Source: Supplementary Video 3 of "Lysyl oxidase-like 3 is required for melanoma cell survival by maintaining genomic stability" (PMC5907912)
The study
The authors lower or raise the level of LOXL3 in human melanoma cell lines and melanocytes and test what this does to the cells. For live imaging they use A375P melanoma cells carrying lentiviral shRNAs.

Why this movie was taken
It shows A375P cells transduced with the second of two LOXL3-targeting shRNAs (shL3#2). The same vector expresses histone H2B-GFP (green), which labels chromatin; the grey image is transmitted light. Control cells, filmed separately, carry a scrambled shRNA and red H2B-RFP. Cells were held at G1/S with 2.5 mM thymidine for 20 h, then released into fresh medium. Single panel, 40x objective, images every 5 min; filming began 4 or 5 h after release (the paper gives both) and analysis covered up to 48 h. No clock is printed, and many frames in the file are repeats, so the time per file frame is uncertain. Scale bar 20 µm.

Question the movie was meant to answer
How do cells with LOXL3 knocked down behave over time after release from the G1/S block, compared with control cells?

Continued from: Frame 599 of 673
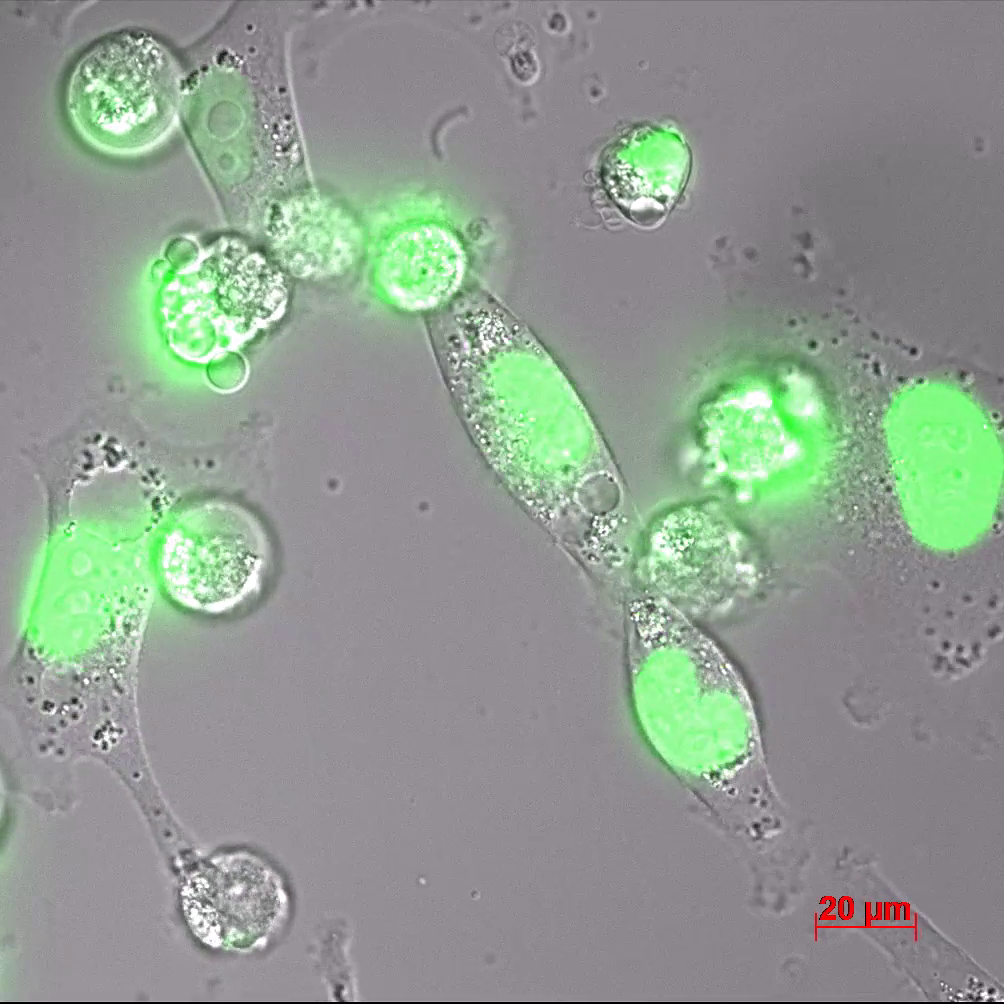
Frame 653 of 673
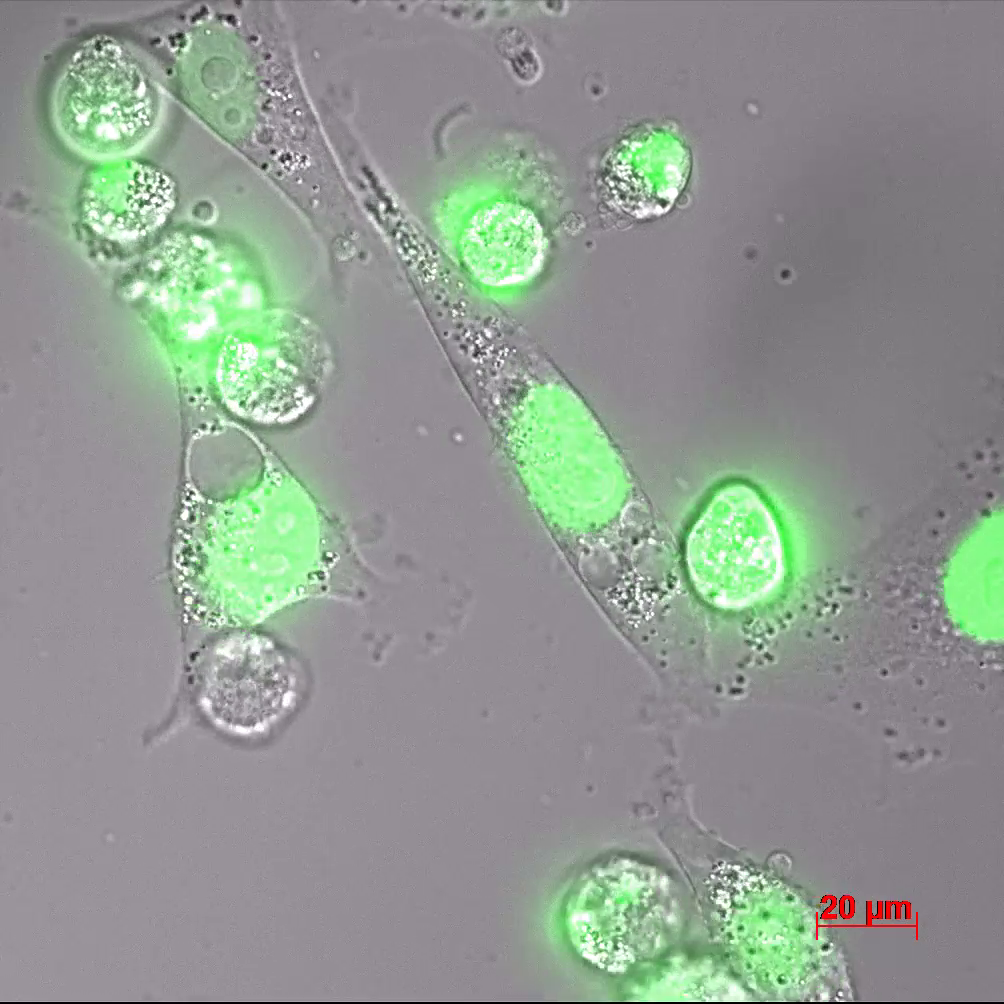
The survivors keep pulling on their surroundings, and still no cell visibly enters mitosis. The vacuolated cell at the left shortens its long tail and becomes compact, drawing its attached corpse about 40 µm until the two touch, so its adhesions and contractile machinery still work. It also joins a chain of dead neighbours while keeping a clear vacuole roughly 15 µm wide. The large-nucleus cell stays spread and sends a long process past the faint cell, its vesicles streaming in, presumably along microtubules. Several vacuoles now lie behind its uncondensed nucleus; this may be growing stress, though it does not die here.

The H2B-GFP-rich sphere loses its blebs gradually and becomes a smooth ovoid with no plate, so the renewed blebbing was again temporary. Beside it, the flat cell's nucleus turns nearly a quarter circle as it moves out of view.

The notched cell leaves at the bottom with its corpse. Another cell, whose thin process was already in view alongside it and stays after it has gone, then follows that process in, its nucleus looking mottled. Two rounded, H2B-bearing bodies come with it; whether either is the notched cell or its corpse is unknown.

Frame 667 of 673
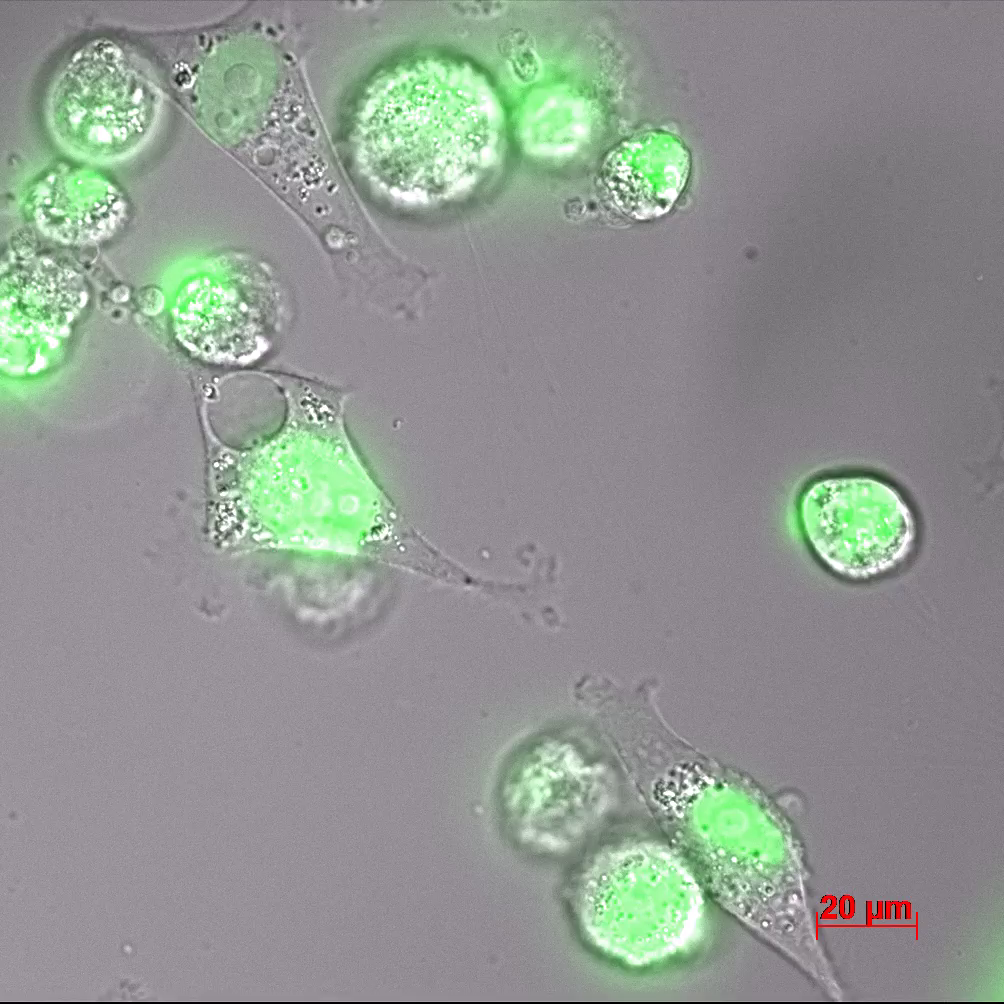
The large-nucleus cell has probably begun to die, which would add to the cases where vacuoles came before collapse. It stays long and spread, with a smooth nucleus and vacuoles behind it, until it abruptly vanishes; a granular sphere about 30 µm wide then appears near the end of its upper process. Retraction toward those last adhesions would explain the shift. H2B-GFP is speckled through the sphere with no plate, and earlier cells rounded after death, but blebbing was not caught, so mitotic rounding remains possible.

With its neighbours gone, the smooth ovoid is carried about 30 µm away, still without dividing. The vacuolated survivor swaps its old tail for a new process extending away from the corpse chain, so it can repolarise despite its large vacuole. One corpse shifts left, leaving a beaded strand.

The lower cell's mottled nucleus now looks smooth with a clear nucleolus, so the mottling was probably overlying vesicles or focus, and the cell is in interphase. Of the two bodies beside it, the lower carries a knobbly, blebbing fringe for most of this interval before smoothing, so it is probably a dying cell rather than one rounded for mitosis. The faint cell remains spread.

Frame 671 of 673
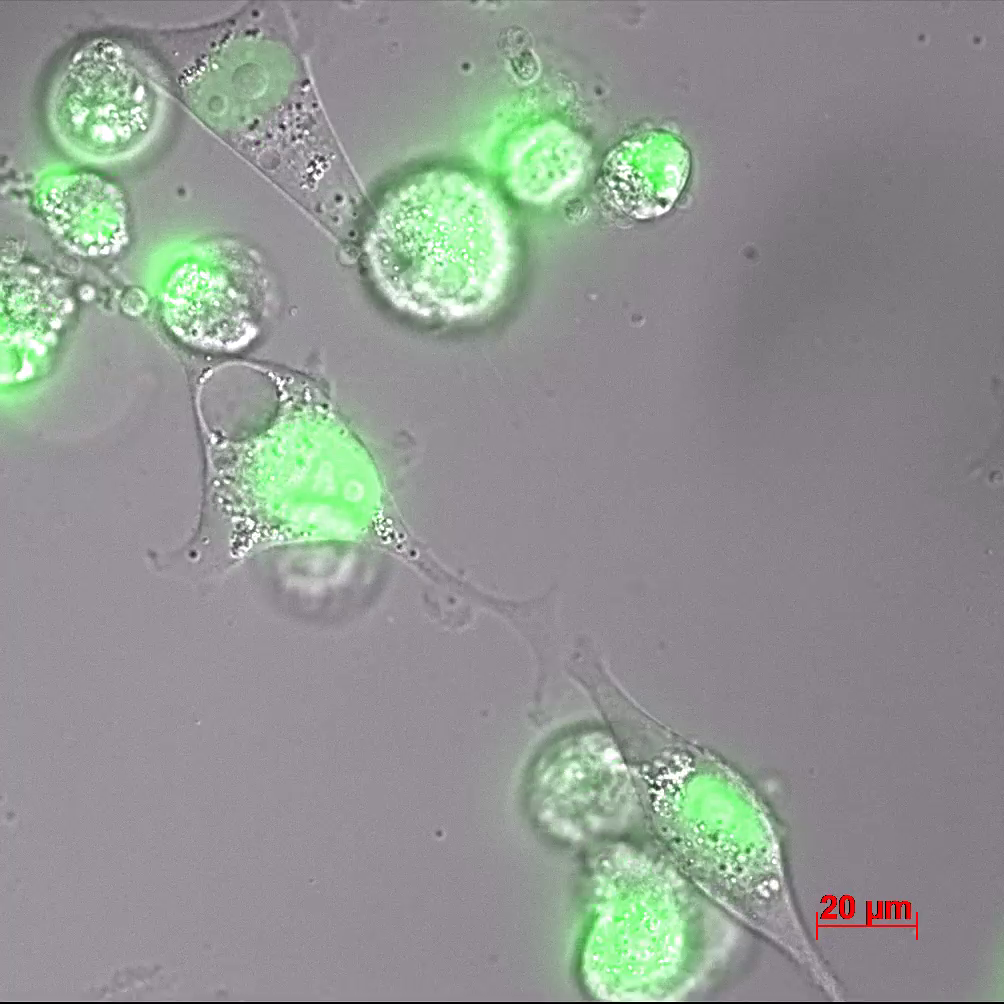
The lower H2B-bearing sphere next to the elongated cell blebs again, which supports reading it as a dying cell. Its outline, smooth a moment ago, turns knobbly; it then elongates, with a paler sac beside it and diffuse H2B-GFP but no plate. As in earlier corpses, smooth and blebbing phases alternate, which fits bouts of cortical contraction pushing contents into blebs.

The probable large-nucleus cell remains a sphere about 30 µm wide, moving roughly 20 µm toward the faint cell's lower process. Its speckled H2B-GFP shows neither plate nor separation. Death still seems likelier, but mitosis is not excluded.

The vacuolated survivor lengthens its new process until it comes close to the elongated cell's narrowing front, so protrusion continues. The smooth ovoid leaves view undivided. Thus, near the end, this field shows two clear mitoses and many deaths, mostly from apparent interphase. The scrambled control, filmed separately after the same block, divides about 20 times over as many images, so thymidine alone does not explain the imbalance, although one field of each cannot measure it.

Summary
Thymidine washout lets stalled A375P cells finish S phase and move on toward mitosis, while H2B-GFP follows their chromatin under LOXL3 knockdown. I give file frames; the file holds about 280 distinct images, or roughly 23 h at 5 min each. The spacing may be longer: a control daughter cell divides again after about 100 images, which would be an implausibly short 8 h.

At frame 1 the clearly visible cells look to be in interphase. By frame 151 two have divided, one after an extended mitosis, and by frame 213 the brighter sisters crawl apart. No later division is seen. Other cells migrate, and several flatten with large, uncondensed nuclei.

Death is first followed at frame 237. Further cells collapse around frames 285, 333 and 383, five more between 399 and 477, including both bright sisters, and probably the elongated neighbour at 519: about ten. They retract, bleb and clump their chromatin, as in apoptosis; some corpses later swell or turn dull, probably as membranes fail. The large-nucleus cell probably follows by frame 667. At frame 671 three spread cells remain among corpses: a faint one, a vacuolated one and an elongated one. Protrusion and traction thus persist almost to the end.

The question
After release, these knockdown cells can divide (frames 87–213), but few do, and many die, mostly from apparent interphase. The scrambled control, filmed separately, divides at least 20 times over as many images, fills its field and shows no clear blebbing death in the frames I sampled. The first hairpin's movie shows both divisions and deaths, so it supports the deaths but is less extreme. Thymidine was common to all, which points to the knockdown, although these are single fields with different H2B fluorophores.

Mitosis itself may be affected. The slow cell took about 17 images from condensation to cleavage, with a partly aligned bar that was lost before a narrow plate formed (frames 75–115), against two to four in the control divisions checked; it also shed an anucleate fragment. The other dividing cell took about four. Both of its daughters died in the next interphase, and one carried a recurring extranuclear H2B spot, so mitotic damage is plausible but unproven. In other work, LOXL3 silencing in melanoma cells brought double-strand breaks, aberrant mitosis with G2/M accumulation, and apoptosis (PMC6678131). Caspase activity, DNA damage and LOXL3 level were not reported in this movie.

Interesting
Large vacuoles precede several deaths (frames 237, 333, 383), yet one cell survives with a vacuole about 15 µm wide (frame 653). They could be macropinosomes or swollen lysosomes, marking stress rather than causing death. The association is moderately sure. Dextran uptake, LysoTracker and a macropinocytosis inhibitor would test it.

Several nuclei reach about 25–30 µm without visible division, against about 18–21 µm for most at frame 1. This could mean growth in a G2 arrest, endoreduplication or simple flattening; I am unsure which. One control nucleus also reaches about 30 µm, so size alone is not specific to the knockdown. FUCCI, DNA content and confocal volume would separate these, with p53 and γH2AX staining to look for damage.

Dying cells sort H2B-GFP into smooth lobes away from granular organelles, then often merge them again (frames 239, 293, 359, 393, 483). The behaviour is clear; its mechanism, perhaps fluctuating actomyosin contraction of a still-connected cell, is a guess. ROCK inhibition, a membrane marker and a live caspase reporter would test it.

